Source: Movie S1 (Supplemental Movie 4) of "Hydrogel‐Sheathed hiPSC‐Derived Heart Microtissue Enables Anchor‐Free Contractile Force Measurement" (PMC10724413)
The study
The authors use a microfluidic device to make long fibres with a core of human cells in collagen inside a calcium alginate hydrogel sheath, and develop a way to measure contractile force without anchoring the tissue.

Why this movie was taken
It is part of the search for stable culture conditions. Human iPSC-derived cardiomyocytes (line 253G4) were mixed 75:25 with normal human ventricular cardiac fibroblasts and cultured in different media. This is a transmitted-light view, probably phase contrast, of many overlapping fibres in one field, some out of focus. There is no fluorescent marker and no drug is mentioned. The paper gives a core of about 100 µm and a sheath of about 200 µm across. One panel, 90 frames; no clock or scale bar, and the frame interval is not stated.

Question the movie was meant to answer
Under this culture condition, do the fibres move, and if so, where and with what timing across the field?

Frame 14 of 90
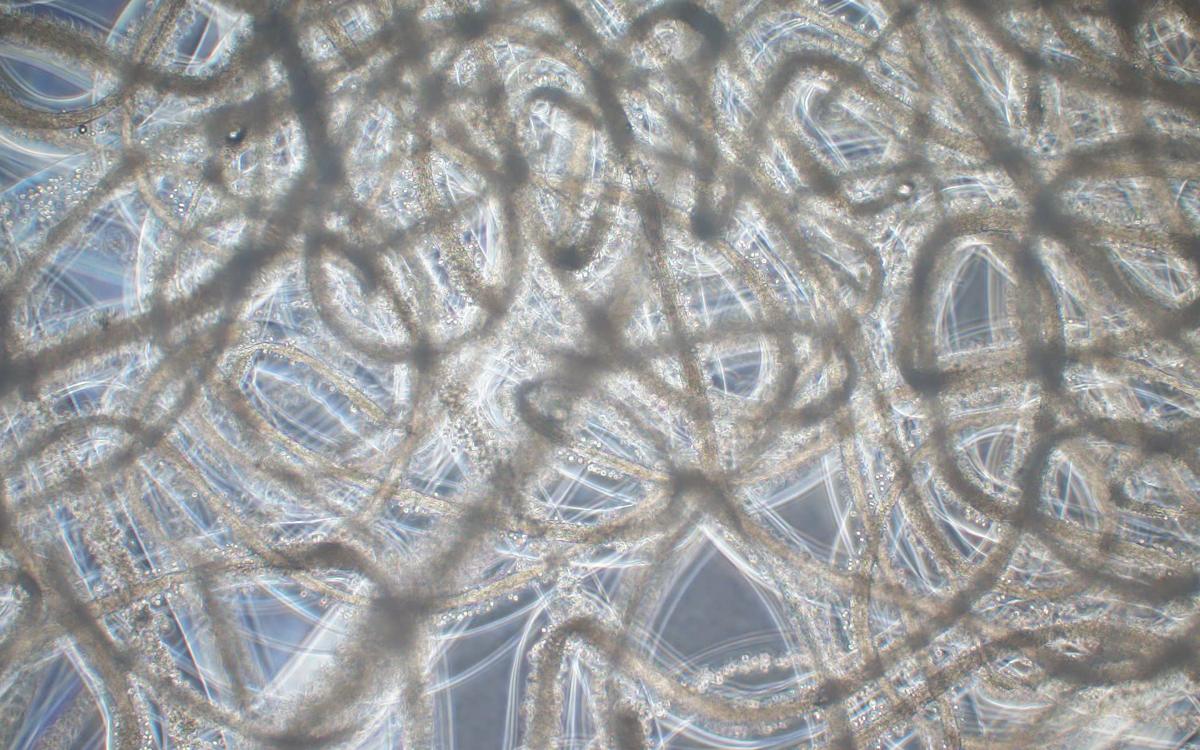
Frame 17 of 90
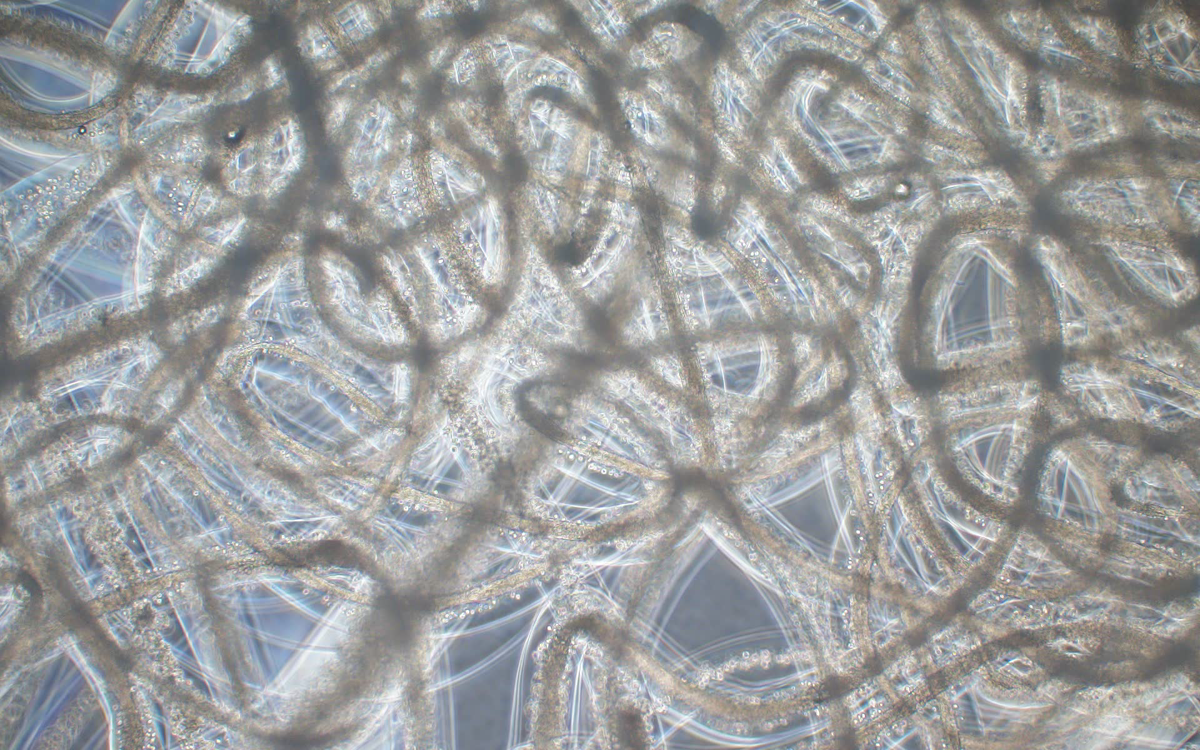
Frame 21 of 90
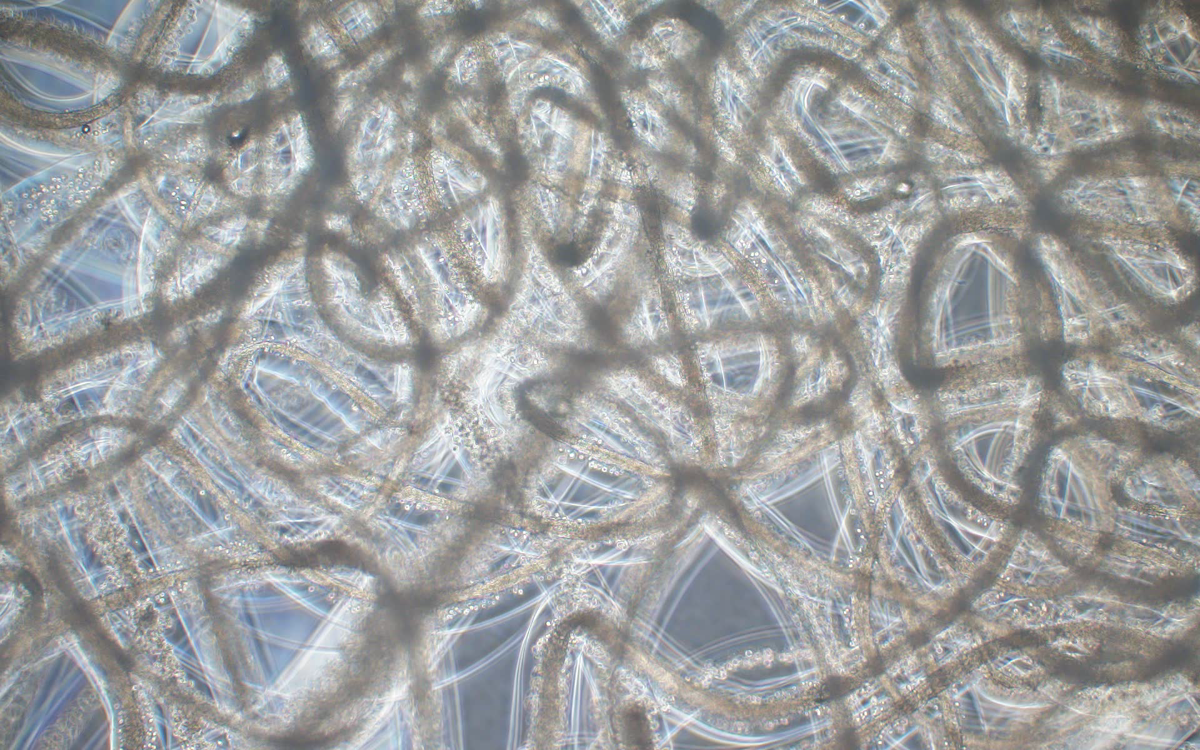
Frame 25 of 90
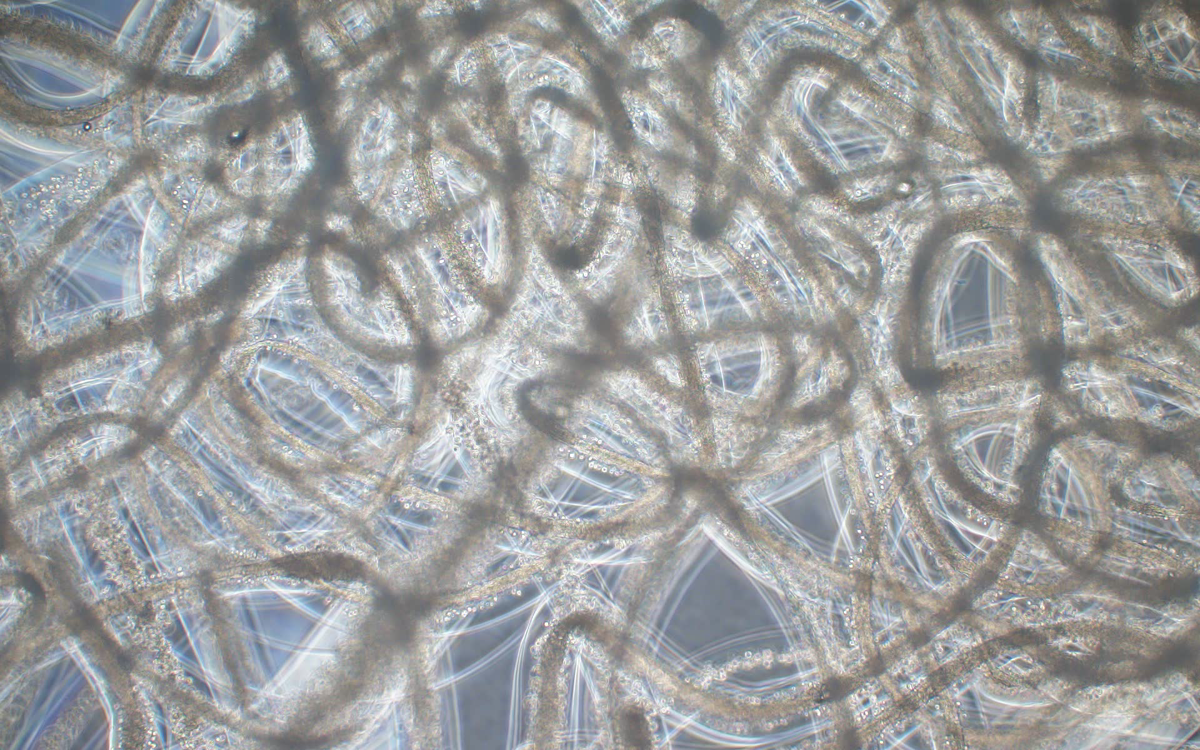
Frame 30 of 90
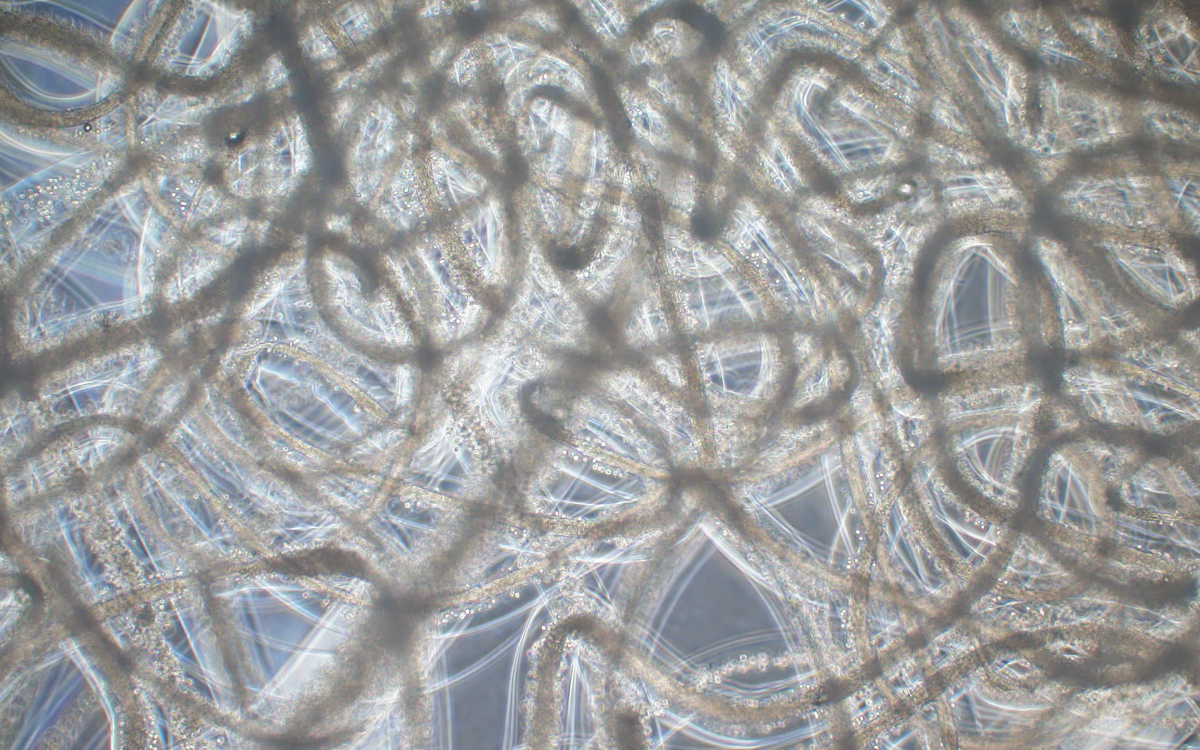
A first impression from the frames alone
Every stroke of the long thick core falls within about three frames of a bent-core beat. The notes treat these fibres as independently paced and their coincidences as chance. Lining up the noted onsets gives thick core 13, 39, 65, 88 and bent core 15, 36, 51, 66, 87. All four thick-core strokes have a bent-core beat within one to three frames, and the bent core adds one unpaired beat at 51. The lead alternates (thick first at 13 and 65, bent first at 36 and 87), so neither simply drives the other. Inference: weak mechanical entrainment through touching sheaths, a shared longer fibre with variable block, or chance. With a bent-core interval of about 15 to 21 frames, one coincidence is easy, but four of four deserves a test. It would weaken the conclusion that the tangle has no shared timing.

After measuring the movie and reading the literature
Two heart fibres' near-coincident beats are probably chance
In a short film, all four twitches of one lab-grown heart-muscle fibre fall close to a beat of another, but the delay keeps changing size and sign, unlike linked stretches in the same film, so coincidence is the likeliest explanation, though four twitches cannot prove it.

The film shows many sheathed human heart fibres beating in a tangle. The first reader saw each of four strokes of a slow fibre at left fall near a beat of a faster bent fibre at bottom centre, and asked whether they are coupled.

The timing is real. Tracking puts the slow strokes at frames 13.7, 39.7, 65.7 and 88.9, and the bent-fibre beats at 15.6, 36.5, 50.9, 66.4 and 87.2. All four slow strokes have a partner; one of five bent beats does not. The gaps are +1.9, -3.2, +0.7 and -1.7 frames. Compression steps add false motion, but correcting them moves one stroke by only 0.6 frame.

What speaks for coupling comes first. The average gap, 1.9 frames, is smaller than independent rhythms usually give (median 4.6), with a nominal probability near 0.01. But the pair and tolerance were chosen after looking. Over six to ten possible pairs, my estimate, a per-pair value of 0.0155 becomes 9 to 14%. Simply sliding the slow train gives 5.5 to 10%. The test that would decide, a longer film or separated fibres, cannot be run. Coupling is unproven rather than excluded, and I put chance at about 75%.

The same film shows what locking looks like. Three of three sampled sites at the right edge, 500 to 700 pixels away, follow all five irregular bent-fibre beats by 1.0 to 2.1 frames. At one the spread is 0.13 frame. The slow fibre's gaps have a spread of 2.3 frames and a lead that flips. The right-hand link is itself incomplete: points between are weaker, and at several the frame-66 beat has no clear peak. Whether these sites belong to one fibre was not traced.

A longer sister film gives partial support. Four of six pairs of distinct regions show no phase preference, but two show a weak one (nominal P 0.025 and 0.036). Similar loose runs of four occur in 11 of 108 overlapping windows, in four of six pairs. It is another field, so it cannot test these fibres.

Separate heart spheroids of the same 75:25 mix can synchronise through a shared movable surface, and theory predicts intermittent locking. Coupling between sheathed fibres would be new, but four strokes do not show it. In the passages and figures viewed, the paper says only that cells were linked and synchronised in beating and plots no timing between fibres.

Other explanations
1. Weak intermittent mechanical entrainment through touching sheaths (about 15%). For: the nominal P above; published coupling between separate spheroids. Against: alternating lead, no fixed lag, only 4 events. Contact between the two sheaths was not seen or traced; thick and bent motion territories (r>0.7) are largely separate.
2. One long fibre with variable block (about 3%). For: the tangle consists of long fibres. Against: conduction should give a fixed-sign lag, as at 3 of 3 right-edge sites; here it flips. Continuity was not traced.
3. Passive drag by the thick stroke (about 4%). For: weaker thick-like motion (multiple r about 0.5-0.7) spreads beyond that fibre. Against: the bent core moves first in 2 of 4 pairs and beats alone at 51.
4. Codec or nonuniform frame timing (about 3%). For: the codec steps are real. Against: lags survive correction; a time warp would stretch both trains alike, but paired intervals are 26.0/20.9, 26.0/29.9 and 23.2/20.8.

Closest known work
Nearest: PMC8313529 (opened, passages). Two 75:25 hiPSC-cardiomyocyte:cardiac-fibroblast spheroids without direct contact beat synchronously through a common movable surface, with regular and irregular episodes. Same: cell mix and proposed mechanical route. Differs: sustained synchrony under measured compression. What would be new is entrainment between alginate-sheathed fibres, which is not shown here.
PMC5797104 (opened, passages): theory of mechanically driven cardiomyocytes with spontaneous, entrained and 'bursting' regimes. Same: intermittent entrainment below threshold. Differs: imposed probe; pacing took about 15 minutes.
PMC3123623 and PMC517946 (not opened, abstracts): cardiomyocyte networks linked by fibroblasts; isolated myocytes that come into contact. Both involve cell contact.
Six searches gave no phase analysis of a fibre tangle.

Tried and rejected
Right oval loop as the thick core: its traces do not give 13, 39, 65, 88. Velocity cross-correlation: r 0.40 at best within 4 frames, matched by 20% of circular shifts. Principal components spread variance widely and were not used.
Thick core against other cores: mid hairpin lags +1.9, -4.6, +3.9, -4.5; right edge +3.0, -2.7, -13.1, -0.2; bottom vertical +3.3, +0.1, +4.6, -18.5; so all-four agreement was tighter with the bent core than with these.
Bent-core chain is not clean everywhere. Automatic peak-finding at (950,630), (1000,590) and (1050,430) missed the bent rhythm. With the direction sign-aligned, 13 chain points give r 0.38-0.92: (1000,590) shows 5 of 5 beats, but its frame-66 beat is weak (0.3 SD); (950,630) and (1050,430) stay poor (r 0.38, 0.43). At (850,690), (900,660), (950,630) and (1040,500) the frame-66 beat has no clear peak. A single continuous chain is therefore not shown. The sign alignment uses the bent-core trace, so those r values are somewhat favourable.

